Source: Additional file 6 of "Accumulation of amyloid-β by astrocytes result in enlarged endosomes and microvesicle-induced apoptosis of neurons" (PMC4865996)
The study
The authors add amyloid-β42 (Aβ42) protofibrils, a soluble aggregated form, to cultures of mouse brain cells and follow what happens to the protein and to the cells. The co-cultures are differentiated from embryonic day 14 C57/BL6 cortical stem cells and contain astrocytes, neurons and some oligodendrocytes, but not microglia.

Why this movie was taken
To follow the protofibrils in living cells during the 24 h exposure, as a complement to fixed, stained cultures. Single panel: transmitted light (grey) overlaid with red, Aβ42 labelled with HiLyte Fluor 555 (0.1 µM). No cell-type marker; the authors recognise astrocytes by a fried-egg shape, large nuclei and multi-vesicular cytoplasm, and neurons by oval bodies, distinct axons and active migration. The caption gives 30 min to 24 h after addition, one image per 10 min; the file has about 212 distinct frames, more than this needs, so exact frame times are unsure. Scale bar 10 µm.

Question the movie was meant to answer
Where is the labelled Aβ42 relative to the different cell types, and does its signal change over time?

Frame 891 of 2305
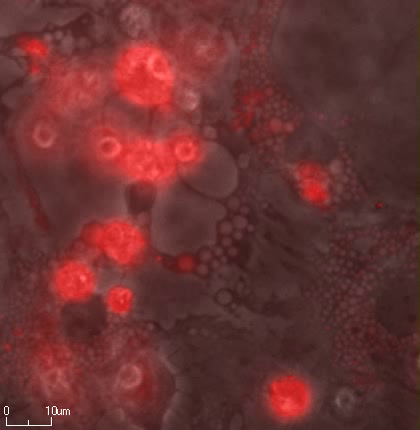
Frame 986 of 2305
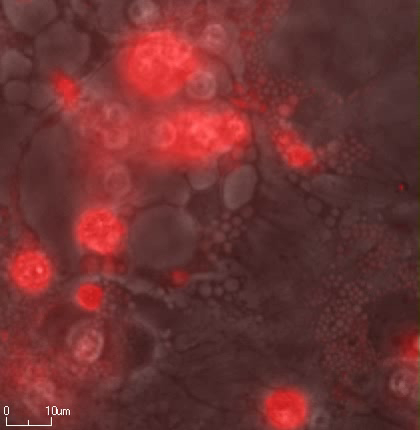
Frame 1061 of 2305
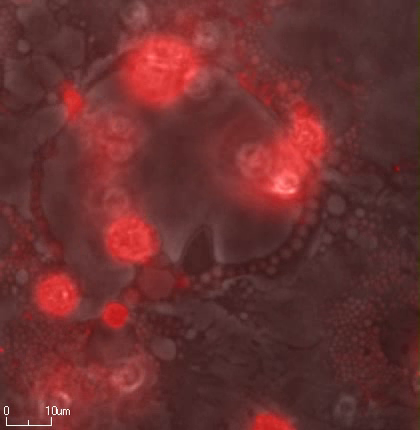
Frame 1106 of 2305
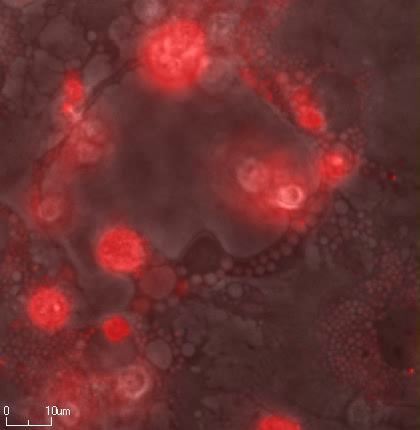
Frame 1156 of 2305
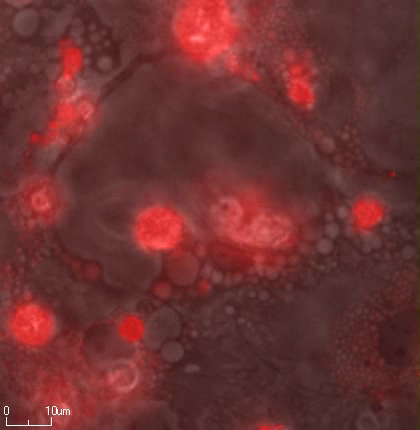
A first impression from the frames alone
Deposits go out of focus while the fluid space is large and sharpen as it shrinks, as if a dome lifts and lowers them. Seen: the central chain is fairly sharp at frames 722-726, becomes hazy and ring-bearing as the fluid space grows (891-1115), and stays blurred most of the time until 1574. By 1640 the right-hand body is two compact, bright, granular deposits. Deposits outside the space, such as the lower-left ones, stay sharp throughout, so a whole-field focus drift does not explain it. Inference: the fluid raises an upper cell sheet and the deposits on or in it, then lowers them as it drains. That makes the focus change a crude height record and means that dimming here is not degradation. It keeps a domed blister or a tall, giant vacuole open and argues against a flat gap between cells.

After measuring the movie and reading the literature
Giant vacuole shifts amyloid clusters out of focus
While one giant fluid-filled vacuole swells among amyloid-loaded brain cells, two amyloid clusters beside it blur and later sharpen again as others stay sharp, so their dimming is mainly movement out of the focal plane and not loss of amyloid; the blur does not track the vacuole's size.

No height was measured in this movie, so everything about lifting is inferred from blur. What is seen is this: as one giant vacuole forms, 2 of 6 amyloid bodies or groups followed at or over it blur clearly and later recover. The right cluster's edge gradient drops from 6.4-8.6 to 1.3-5.5 between frames 1109 and 1565 and returns to 8.4-12.3; a body outside and a fragment of the same chain stay above 10 throughout. The left group drops from 7.4-11.2 to 3.2-6.4 while it lies over the space and returns to 8.9-13.9 once it reaches the rim. One rim body softens mildly, one starts hazy and sharpens late, and two hold steady. The microscope's focus is excluded, since sharp and blurred deposits share images.

The first reader's rule, blurred while large and sharp as it shrinks, fails. Hand-traced area shows no relation with sharpness (rho 0.12, p 0.58). The right cluster is worst after the outline has contracted, is mostly at the rim by then, and recovers in essentially one image step. The left group recovers while the space is near its largest. Nor are all outside deposits sharp: one group is hazy before the space exists, and a movie without a giant vacuole in the frames viewed also has hazy deposits.

The dimming is probably not degradation, because the halo widens and the light comes back in one image. The support is imperfect: total red in a wide window falls 31% before rebounding, which light outside the window could explain.

I favour displacement by the vacuole as the cause (0.65). Small vacuoles fuse to make it, strands link two clusters, concentric outlines suggest rounding, and dots appear over the space just before the right cluster sharpens. The softness of a rim body covaries with that of the cluster (rho 0.48, p 0.03, not independent images), more than the outside control does. The main rival is loose corpses or cells climbing over others: the cluster jumps sideways by about 14 um, and the paper places inclusions with dead nuclei. Focus cannot separate vacuole from blister.

Fig. 6a shows this field and vacuole, and its 52 h panel includes the hazy deposit without comment. File labels 6 and 9 seem exchanged, so this movie covers the time after 24 h. Fluid raising cells is familiar from epithelial domes. With one vacuole, this is mainly a caution that fluorescence lost beside vacuoles may be focus.

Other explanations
1) Microscope focus drift: rejected, E and L sharp in the same images; 0.03. 2) Loose corpses or cells climbing over piled cells, the vacuole coincidental: for, sideways jumps, hazy groups before the vacuole and in file 9, left-rim body hazy outside the outline, inclusions co-localising with dead nuclei (Additional file 2); against, two clusters affected during this vacuole's life, LG's recovery on leaving it, M-R covariation; 0.25. 3) Loss and regain of Abeta: for, total red in the wide window falls 31%; against, it returns in one image and the halo widens from r50 6.3 to 12.7 um; halo light beyond the window or below background can explain the fall; 0.05. 4) Lens effect of the fluid: R blurs also outside the rim, M at the space stays mostly sharp; 0.05. 5) Blister under a cell sheet instead of intracellular vacuole: focus cannot decide; fusion, vesicle-filled rim and the paper's Rab5 staining of other, fixed cells favour a vacuole; blister 0.15 (a separate question from 1-4).

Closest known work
Nearest: PMC4865996 (opened), same field and vacuole, fusion and collapse; left as new is only that adjacent amyloid clusters leave and re-enter focus. PMC10690596 (passages read): epithelial domes enclosing a fluid lumen with AFM height; same idea of fluid raising cells, different tissue, no deposits. PMC3312890 (passages read): astrocytes engulf corpses into fluid vacuoles and neurons migrate on top of astrocytes; supports the loose-cell rival. PMC10669708 (passages read): massive vacuoles in senescent engulfing cancer cells, imaged in 3D; no amyloid. PMC9809017, PMC8173980, PMC8261248: abstract openings only.

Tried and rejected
Whole-field defocus (E and L sharp). Area as a height proxy (no correlation). Conservation of total red as proof: only approximate, 31% fall in the wide window before rebound. Saturation as cause: blurred states are unsaturated; clipping affects only sharp ones. Red peaks for M, L and E are clipped, so gradient was used. Repeat in other movies: not possible. Searches on domes, methuosis, defocus height and astrocyte storage returned no report of this event; absence from ten or fewer searches is weak evidence.

